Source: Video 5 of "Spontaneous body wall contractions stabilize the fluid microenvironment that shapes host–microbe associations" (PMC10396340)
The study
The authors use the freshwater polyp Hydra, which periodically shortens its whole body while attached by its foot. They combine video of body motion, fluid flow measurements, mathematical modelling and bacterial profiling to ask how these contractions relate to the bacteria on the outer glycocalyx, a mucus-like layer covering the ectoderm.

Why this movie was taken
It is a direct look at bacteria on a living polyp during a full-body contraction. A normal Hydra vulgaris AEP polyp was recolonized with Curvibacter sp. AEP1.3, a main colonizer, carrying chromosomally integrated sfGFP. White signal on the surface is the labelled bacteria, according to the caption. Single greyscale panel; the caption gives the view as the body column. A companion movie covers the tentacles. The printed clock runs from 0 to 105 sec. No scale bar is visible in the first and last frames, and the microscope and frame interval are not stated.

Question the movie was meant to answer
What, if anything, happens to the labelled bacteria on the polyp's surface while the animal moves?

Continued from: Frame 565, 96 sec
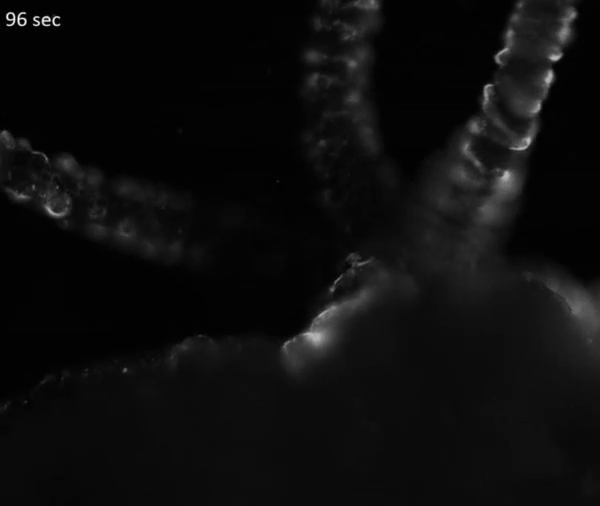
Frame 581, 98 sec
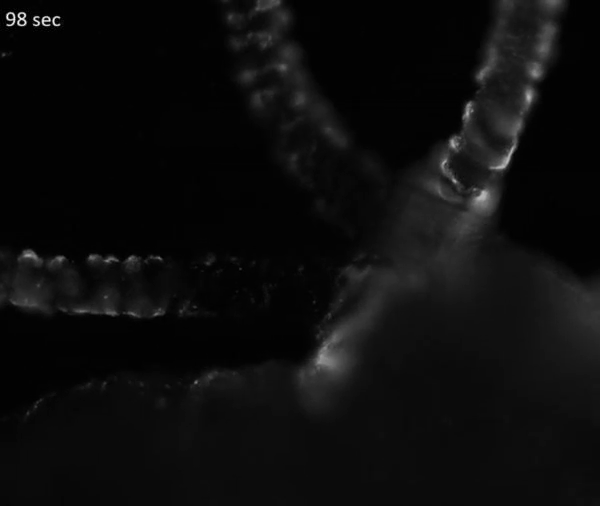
The polyp stays contracted as its head tilts a further 5° or so toward the brightly colonized flank, while two tentacles bend much more. The dipping tentacle swings down over the flank and the middle one follows, faster after 97 sec; each turns by 20–25°, whereas the outer tentacle moves footward with its base and hardly turns. Trunk tilt therefore accounts for only part of the motion, and longitudinal muscle on the flank-facing side of those two tentacles probably supplies the rest.

Flank Curvibacter clusters move footward and inward. Spacing near the bright patch changes by only a few percent, but a spot lower on the flank leaves the rim and slides onto the face of the trunk, ending about a quarter closer to its neighbour. The column is therefore probably rolling as well as tilting, so apparent spacing there no longer measures length, and re-extension is still not evident. The smooth bacterial outline near the tentacle bases becomes granular, and specks appear beside it. Many lie over the dipping tentacle's base as it comes into focus, so they are probably attached colonists, though a loosened layer cannot be excluded. The opposite shoulder's rim blurs, as expected from tilt. A new free speck far from the body has no traceable source, so shedding remains unproven.

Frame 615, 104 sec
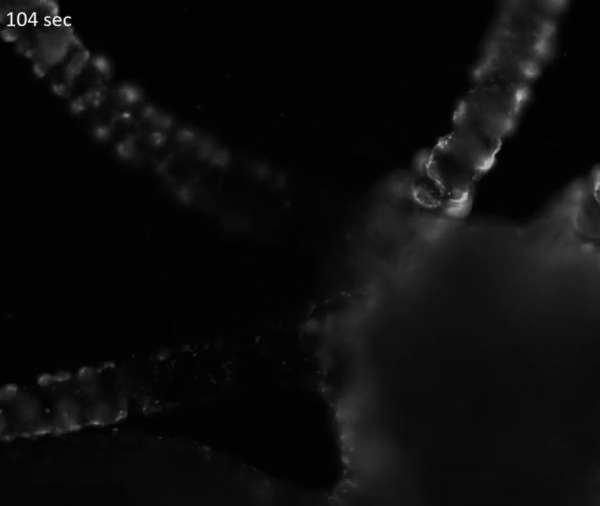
The crease below the dipping tentacle opens on the colonized flank, slowly at first and faster after about 101 sec, turning into a deep notch. Its floor moves footward roughly twice as far as the tentacle base, bringing a long stretch of wall into profile. Partial relaxation of longitudinal muscle in the upper trunk could do this, but so could continued rolling of the column, which had already begun to carry flank colonists onto the face of the trunk. The bright bacterial patch beside the notch hardly lengthens, so re-extension is not established.

The dipping tentacle sinks and then slopes footward, and the middle one swings about 30° the same way. The outer one barely turns, so the tentacles are still bending individually. Another tentacle base rises into view on the opposite shoulder.

Curvibacter forms a thin dotted line along the exposed wall, probably colonists that the fold had hidden or packed together. The specks over the dipping tentacle's base move with it, which strengthens the case that they are attached. A few free specks appear beside the middle tentacle without a traceable source, so shedding remains undemonstrated.

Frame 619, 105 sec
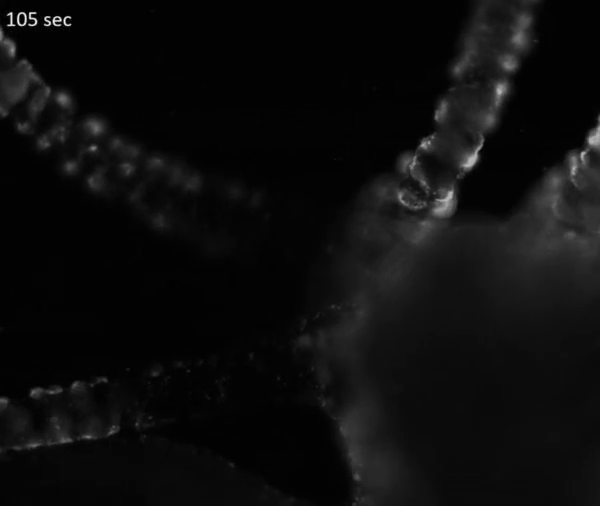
The polyp's head tilts about 5–6° toward the brightly colonized flank. That side sinks footward while the new tentacle base on the opposite shoulder rises. The outer and middle tentacles turn by similar angles, so their motion is now mostly shared, probably driven by one-sided tension in the trunk's longitudinal muscle. The dipping tentacle moves footward without turning much, perhaps because its own muscle opposes the tilt.

The notch deepens slightly and its floor leaves view, while the wall beside it moves with the head, so rotation could account for much of the exposed surface and re-extension remains unproven.

Curvibacter rims at the outer tentacle's base and specks on the dipping tentacle keep their arrangement, while the dotted wall line stays attached as it shifts. Two free specks near the middle tentacle briefly follow its swing, then fade. Over the movie, colonists spread, crowd and fold with the epithelium, consistent with glycocalyx anchorage; neither detachment from a traceable clump nor recovery to full length is shown.

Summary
Hydra's ectodermal cells move the body with longitudinal muscle at their bases and house bacteria in the glycocalyx on their outer faces, so each movement deforms the bacterial habitat. For roughly the first 65 sec the column swayed, bent and unbent. Between about 16 and 41 sec its slimmer part also lengthened: it narrowed by nearly a fifth while Curvibacter clumps spread on both of its flanks. Later the clumps mainly reported bending, crowding on the flank that indented near the head. From about 66 sec clumps crowded on both flanks, the column widened and its surface buckled: the onset of the full-body contraction. By about 73 sec the column had nearly doubled in width and drawn the tentacle bases into view, probably as ectodermal muscle worked against gastric fluid. Shortening came in quick steps near 71, 75, 78 and 81 sec. The trunk then stayed contracted while tentacles jerked and the head tilted. After 98 sec a crease below one tentacle opened, but rolling of the column could explain that as well as re-extension, and full recovery was not shown. Throughout, colonists crowded, spread and folded with the epithelium.

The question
The movie answers it partly. Curvibacter stays with the surface: clumps keep their order through bending and extension (0–54 sec), pack together as the column shortens (66–81 sec), and outline the domed flank at 85 and 93 sec. Specks around the head hold their arrangement while it is pulled down (72–74 sec), and rims and dots on tentacles and wall move with the tissue to 105 sec. This fits anchorage in the glycocalyx, although the movie does not show the layer itself. No visible clump detaches, and free specks have no traceable source. What does move past the colonists is water: free specks slide along the nearly still flank (85–96 sec), several changing direction as tentacles swing. In the same paper's dye movie, of a different recording, dyed fluid near the surface is left behind during contraction. Together these suggest that contraction renews the water rather than the colonists. Loss of single cells remains possible, because focus shifts, rotation and the body leaving view prevent counting. Return to the starting arrangement cannot be judged.

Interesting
First, the contraction is rhythmic. Trunk steps come about 3–4 sec apart from 71 to 81 sec, and tentacle jerks continue near 85, 88, 91 and 96 sec. This resembles a contraction burst; in other Hydra, column motor neurons drive contractions about 2–3 sec apart, and neurons at the tentacle base respond to bright blue excitation light (PMC8144215). The trunk steps are fairly certain; a shared rhythm with the tentacles, and whether the imaging light provoked the burst, are guesses. Imaging calcium and bacteria together, at several light levels, would test them.

Second, contraction turns the smooth colonized flank into domes outlined by bacteria (68–85 sec). The clefts could briefly shelter colonists from flow and limit exchange. The buckling is fairly certain; shelter is a guess. Imaging membrane-labelled ectoderm with a glycocalyx stain and diffusible dye would test it.

Third, colonization is uneven: dense patches persist below the tentacles, tentacle bases carry only scattered dots, and farther out bacteria rim what are probably battery cells (85–105 sec). In other polyps Curvibacter was about sixfold scarcer on the head than on tentacles, linked to an antibacterial neuropeptide made around the hypostome and tentacle bases (PMC5614986). That could explain the sparse bases; uneven inoculation could too. Labelled bacteria on polyps lacking the peptide would separate these.

